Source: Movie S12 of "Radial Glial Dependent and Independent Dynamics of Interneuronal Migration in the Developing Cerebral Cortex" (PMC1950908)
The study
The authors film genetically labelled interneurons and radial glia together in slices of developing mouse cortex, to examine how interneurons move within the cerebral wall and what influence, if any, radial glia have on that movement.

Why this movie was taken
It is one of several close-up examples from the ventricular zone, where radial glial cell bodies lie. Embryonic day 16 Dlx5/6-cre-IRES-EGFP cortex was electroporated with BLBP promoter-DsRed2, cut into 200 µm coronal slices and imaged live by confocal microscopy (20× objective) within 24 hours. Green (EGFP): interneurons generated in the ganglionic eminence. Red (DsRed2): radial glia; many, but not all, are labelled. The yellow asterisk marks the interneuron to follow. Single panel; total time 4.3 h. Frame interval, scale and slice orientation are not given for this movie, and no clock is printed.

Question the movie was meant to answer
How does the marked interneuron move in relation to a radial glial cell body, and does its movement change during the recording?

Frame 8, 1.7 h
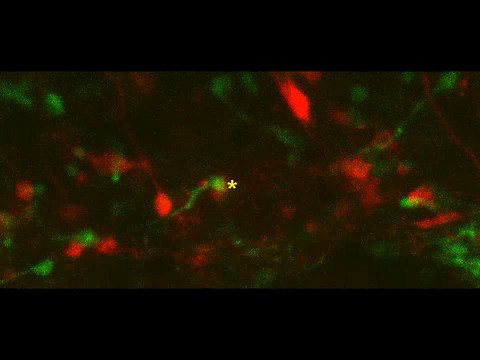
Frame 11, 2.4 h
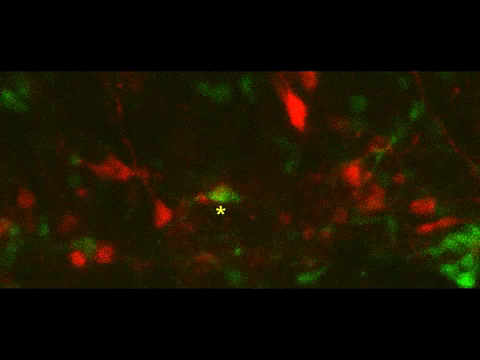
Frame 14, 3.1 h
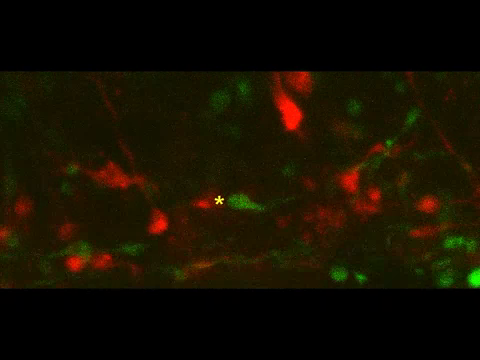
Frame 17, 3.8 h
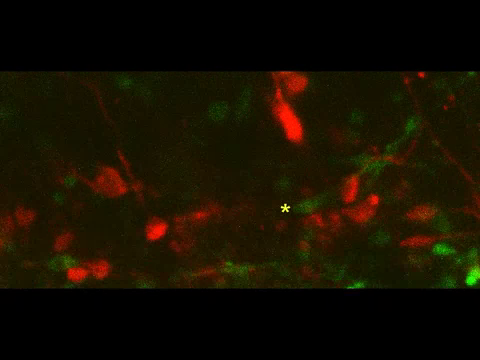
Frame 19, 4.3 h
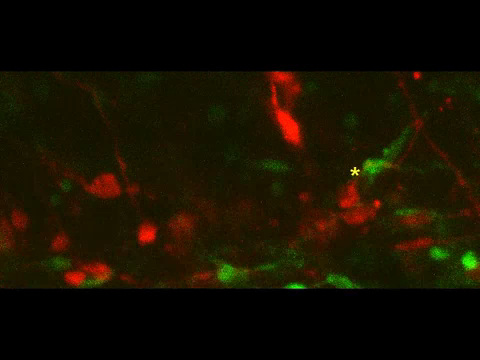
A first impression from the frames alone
The final soma may result from an encounter between two interneurons, or be the resident cell rather than the marked one. Seen: an oblique EGFP strand with a bead and a bulge at its far end lies along this glial fibre for more than an hour and keeps its place relative to nearby glia. At 3.8 h, as the marked cell nears the cluster, the strand looks broader with faint EGFP to one side. At 4.1 h EGFP is continuous from beside the glial body to the strand. At 4.3 h a bright compact soma appears on the fibre as the far bulge dims. Inference: the resident's soma may have moved down its own process toward the newcomer, or the marked cell may have climbed onto the resident. Either would make contact between interneurons, not glial contact alone, a possible cause of the last change in course.

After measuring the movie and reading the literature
Marked neuron joins another on a glial fibre
In this one film the marked migrating neuron most probably ends on a glial fibre where another migrating neuron was already parked, but the film cannot show whether the neuron or the glial cell changed its course.

First, what the film cannot test: which cell is which by label, whether membranes touch in depth, and whether contact changed anyone's course. All interneurons share one colour, no z-stack is given, and the film stops as the event happens. Everything below is one event in one movie.

The first reader proposed that the last soma either arises from a meeting of two interneurons or belongs to a resident rather than to the marked cell. A meeting in the image is well supported; a swap of identity is not favoured.

The resident is a separate interneuron. Its bulge comes in from the upper right in about frames 5-10 along a thin process already reaching the glial cluster, then pauses. From frame 11 to 18 bulge and bead hold their places with steady brightness. The marked cell approaches with a leading process aimed at this fibre from about frame 14. Its last steps are 43, 51 and 26 px, and its frame 18 site is empty in frame 19. The final soma resembles the marked cell in its sharp frames and is far brighter than the resident's bulge ever was. I give this reading about 72%.

Several measurements go against it or weaken it. The marked cell dims about threefold in frames 17-18 before brightening. The final blob is 8% brighter than that cell ever was. The resident's bulge loses 59% of its signal in the same step, and the remaining distal signal (72-86% by two measures) lies about 9 px closer to the newcomer. Two superposed somata are therefore possible.

The faint EGFP noted at 3.8 h may be a third interneuron crossing the fibre from right to left, but its soma is missing in frame 18.

Cause is untested. Glial body, fibre and resident process lie along one line. The earlier reversal near 2 h took place about 200 px from the resident's bulge, so this resident is an unlikely cause.

Two interneurons meeting at one glial strand appear in 2 of 5 other movies opened: S9 and S4. In S4 they pass and the ascending cell continues, which speaks against a general steering effect. The S4 legend already reports the shared strand. The paper scores behaviour only against glia. Contact steering by other cell types is described in a review I opened. What remains is one more crowded encounter, useful as a caution when turns are assigned to glia alone. Multicolour labelling with z-stacks would settle it.

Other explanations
1. Two somata superposed in the frame 19 blob (marked cell plus resident, or plus third cell). About 14%. For: the bulge vanishes, its signal moves inward and the blob is 8% brighter than the marked cell ever was. Against: strand signal already at that place can account for the excess; most distal EGFP remains distal.

2. The bright soma is the resident's and the marked cell left focus. About 7%. For: the resident earlier moved down the strand by roughly 14-20 px per frame; the marked cell was dim in frames 17-18. Against: it needs about 50 px in one frame, several-fold brightening, and simultaneous loss of a cell already heading there.

3. The bright soma is the third, crossing cell. About 5%. For: its soma is not found in frame 18. Against: it was faint, and a spindle appears further along its line in frame 19.

4. Bulge merely left focus. Compatible with the main reading of the soma. For: no z-series. Against as sole cause: reference cells are stable and the gap next to the bead fills.

5. Artefact (drift, gain, bleed-through, duplicates). Under 2%. Green at a bright red body is 24.5-26 against background 22; the only near-duplicate pair is frames 2/3.

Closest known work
Nearest, opened: PMC1950908, the source itself. Movie S4 has two interneurons on one radial glial strand. Same: shared glial fibre, opposed directions. Differs: intermediate zone and simple passing; here VZ, with a paused resident. What is left as new is only this one VZ instance with a resident already parked where the marked cell returns.

PMC10538647 (review; passages opened): contact repulsion of interneurons by oligodendrocyte precursors (citing Lepiemme 2022) and gap-junction attachment to radial glia (citing Poluch and Juliano 2007, Yokota 2007, Elias 2010). Same: contact-dependent steering. Differs: the partner is not an interneuron.

PMC9642031 (PCDH19; passages opened): altering an adhesion-related protein alters interneuron migration in slices with the same reporter. No such encounter in those passages.

PMC3236753 (opened for contact terms, no match): multidirectional interneuron migration.

Abstract only: PMC4522564 (N-cadherin on migrating interneurons and their pathway); PMC5847171 (interneuron pausing).

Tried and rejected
Automatic tracking of the marked soma in a check locked onto the printed asterisk in several frames; those sums were discarded and redone with the asterisk masked. Brightness alone as an identity test was rejected because the marked cell dims about threefold in frames 17-18. A transfer test (distal loss about 1,400 units, junction gain about 19,400) cannot exclude the resident because focus may change. Drift, gain shift, duplication and bleed-through were checked and rejected. S10, S11 and S21 were viewed as sampled frames without a secure case. Searches found no direct precedent for contact steering between cortical interneurons in open titles or abstracts; this does not show that none exists.

